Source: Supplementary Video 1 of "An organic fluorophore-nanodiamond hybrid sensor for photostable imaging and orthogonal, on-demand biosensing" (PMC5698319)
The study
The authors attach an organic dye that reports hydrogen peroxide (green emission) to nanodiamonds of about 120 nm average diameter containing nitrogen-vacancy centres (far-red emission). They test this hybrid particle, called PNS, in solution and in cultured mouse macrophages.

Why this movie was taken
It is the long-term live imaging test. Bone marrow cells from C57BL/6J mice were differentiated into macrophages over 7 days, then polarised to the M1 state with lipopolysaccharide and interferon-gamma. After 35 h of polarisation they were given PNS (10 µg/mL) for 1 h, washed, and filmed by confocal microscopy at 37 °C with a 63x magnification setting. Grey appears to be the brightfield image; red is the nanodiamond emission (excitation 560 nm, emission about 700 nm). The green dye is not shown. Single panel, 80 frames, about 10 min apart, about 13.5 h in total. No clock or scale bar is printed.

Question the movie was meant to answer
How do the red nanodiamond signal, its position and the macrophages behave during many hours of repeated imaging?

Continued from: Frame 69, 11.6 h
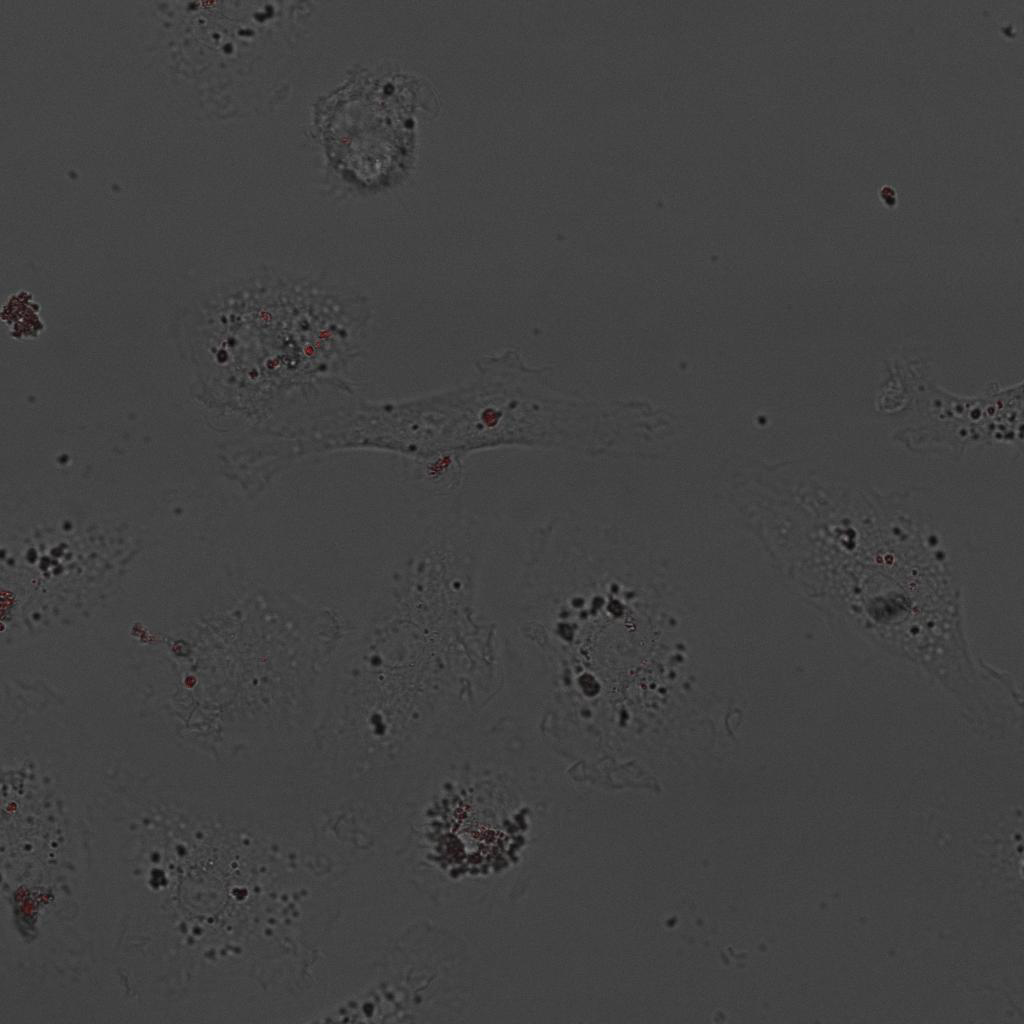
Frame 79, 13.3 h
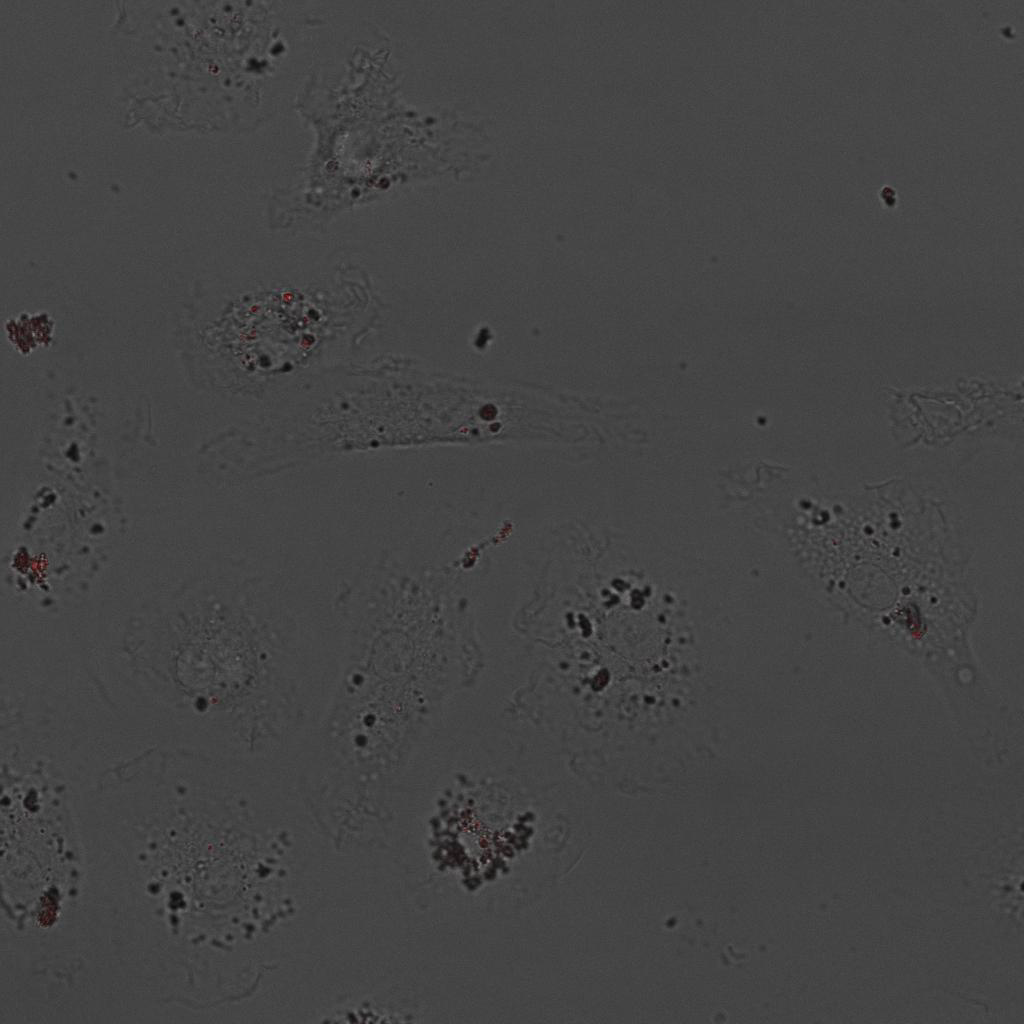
The macrophages are still exchanging material with their surroundings after more than thirteen hours. The long cell has probably released a body: its granular cluster emits at the upper margin at 12.8 h, and ten minutes later a dark body lies beyond that margin, where it turns but travels little. The round body remains inside, so the granular one probably left, by expulsion or by being left behind as the margin retracted.

The nanodiamond chain passes from the left-hand to the elongated cell. The first carries it around its edge until 12.1 h. At 12.3 h it bridges the gap, with an emitting end near the left-hand cell and the other against the elongated cell. By 12.5 h a blurred two-part body overlies the elongated cell's upper end, and from 12.6 h it projects from that cell's tip and emits. The margin of the second probably pulled it across; whether either cell enclosed it cannot be told.

The more recently arrived left-edge macrophage draws in a small, long-stationary dark body at 12.8 h and extends upward. The large cell-free cluster, also long stationary, turns and shifts toward it by 13.3 h while the upper-right cluster stays put, suggesting a pull. The two clusters emit at about 45% and 25% of their starting levels. The uppermost cell spreads, rounds up and respreads, so it remains motile.

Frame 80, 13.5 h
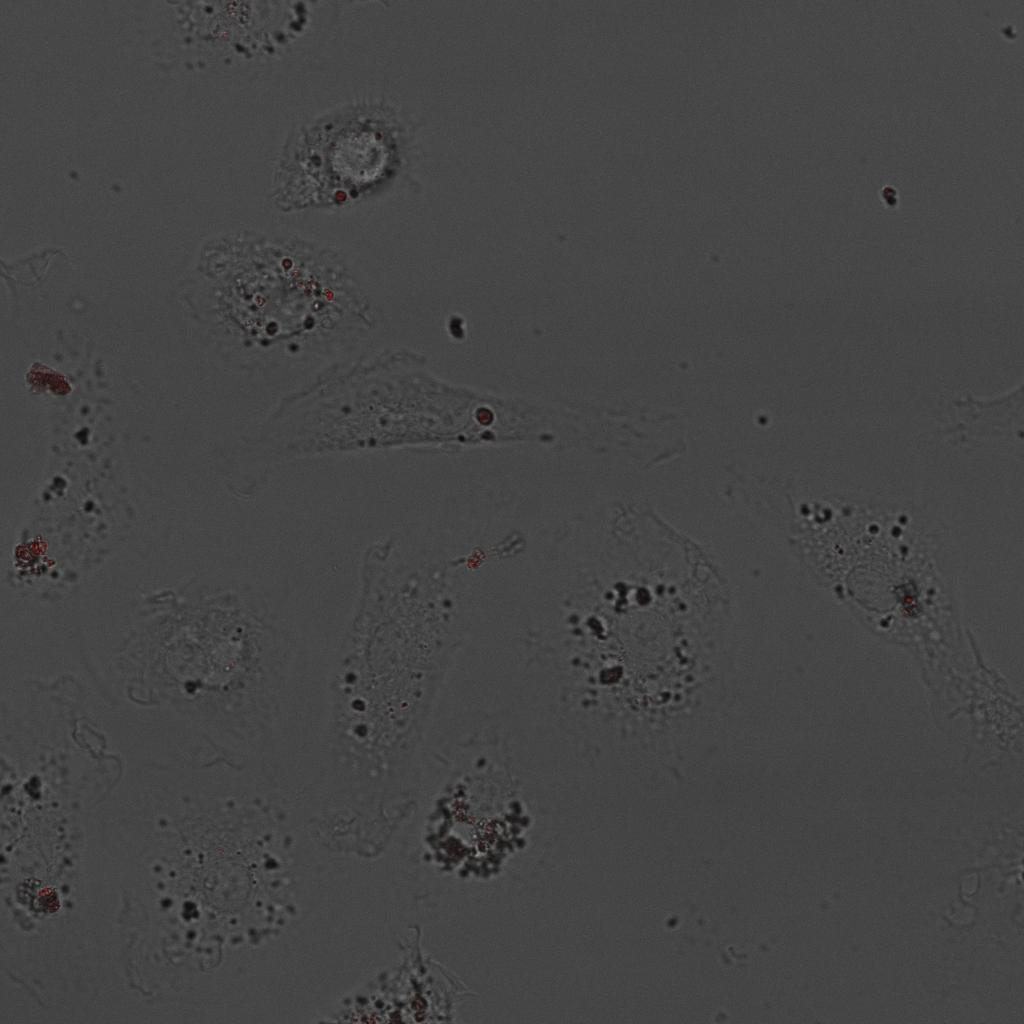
The left-edge macrophage is probably now capturing the large nanodiamond cluster, which had lain free for most of the movie. Its ruffled front reaches beyond the cluster, which has moved closer to the cell body and become more compact and elongated. Actomyosin pulling on a snagged particle would explain this, but one plane cannot show whether the membrane has closed around it. The cluster's emission rises by about a sixth as it is moved, so part of its earlier dimming was position in the plane. The stationary upper-right cluster emits only at about a quarter of its starting level or less. Nanodiamonds therefore remain detectable after more than thirteen hours, but this movie cannot exclude some loss of signal.

The dark body the long cell probably released has shifted toward the neighbouring macrophage while nearby debris stayed put, so a thin margin may be moving it.

At the elongated cell's tip, only the inner part of the chain still emits, so its outer part has moved or defocused. The uppermost fully visible cell contracts again, while the vacuolated cell broadens its tail, so motility persists to the end.

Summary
M1 macrophages crawl by protruding lamellipodia and contracting their rear, while vesicles carry engulfed material through the cytoplasm. At 0.0 h most cells already held nanodiamonds, probably in endosomes or phagosomes, where larger nanodiamond aggregates have been found in other cells (PMC6187705). Their fronts formed and collapsed within ten minutes, and the uppermost fully visible cell repeatedly rounded and respread through 13.5 h. Most cells travelled little, although a macrophage that entered at the left edge near 10.3 h extended substantially late in the movie.

Nanodiamond clusters stayed mobile, probably moved by microtubule motors. The central cell's aggregate curved around the nucleus at 2.2 h, split by 4.8 h and formed three clumps by 8.2 h. By 13.5 h compact dark bodies ringed the nucleus with little emission. The vacuolated cell's aggregate shed smaller bodies from about 4.1–4.6 h. The long cell's two bodies met and parted repeatedly without lasting fusion.

Cells kept exchanging material with their surroundings. The granular cell gained a cluster at 3.4–3.8 h. The left-hand cell gathered a substrate chain at 11.1–11.6 h and it passed to the elongated cell at 12.3–12.5 h. The long cell probably released a body between 12.8 and 13.0 h, and the left-edge macrophage was apparently capturing the large free cluster by 13.5 h.

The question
The movie answers this partly. Nanodiamond emission remains detectable for 13.5 h, but not at a constant level. Stationary cell-free clusters lose 44–63% within the first 0.7 h, just as cargo in several cells brightens. The large one recovers to about 70% of its start by 6.2 h, then falls to about 45% by 13.3 h; the upper-right one ends near a quarter. Recovery shows that focus explains much of this, in line with the reported photostability of nitrogen-vacancy centres (PMC6187705), although some real loss cannot be excluded. Inside cells, the share of dark bodies that emit drops from about 0.3–0.4 in the first hours to 0.1–0.2 late. From 8.2 to 9.9 h emission over the field falls to a third while the large free cluster loses only a tenth, so that loss is mainly intracellular: cargo leaving the plane, compacting or dispersing. Position is dynamic, often near nuclei, with probable late capture and release. The followed macrophages remain attached and keep changing shape, without obvious widespread death. One plane and no particle-free or unilluminated controls prevent firm conclusions about total load, photostability or harmlessness.

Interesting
First, the vacuolated cell stays filled with clear vesicles to 13.5 h, though the largest seen at the start are gone, while from 4.1–4.6 h its single nanodiamond aggregate gives rise to many separate dark bodies. The clear vesicles may be lipid droplets, which proinflammatory macrophages accumulate (PMC9117931), or swollen endosomes, and the cargo probably redistributes among lysosomes. The scattering is clear; the identity of both compartments is uncertain. Lipid, endosomal and lysosomal dyes with z-stacks would distinguish these.

Second, cargo turns from loose, emitting clusters into solid dark bodies that emit little. In the central cell the dark area grows by about 55% over the movie, mostly after 8.2 h, as emission nearly vanishes, and the lower-left cell's cluster does likewise. Vesicles may be compacting cargo in maturing lysosomes, or rising above the plane. I am moderately sure of the coarsening, since a stationary cell-free cluster also went solidly dark during the early focus shift. LAMP1 labelling, three-dimensional nanodiamond imaging and particle-free controls would test this.

Third, the chain passing from the left-hand to the elongated cell (12.1–12.5 h) suggests that neighbours redistribute particles after washing. The chain bridges both cells at 12.3 h, so I am fairly confident of the transfer, but not that either cell had enclosed it. Mixing membrane-labelled, preloaded cells with unloaded ones under faster volumetric imaging, with and without actin inhibition, would test it.

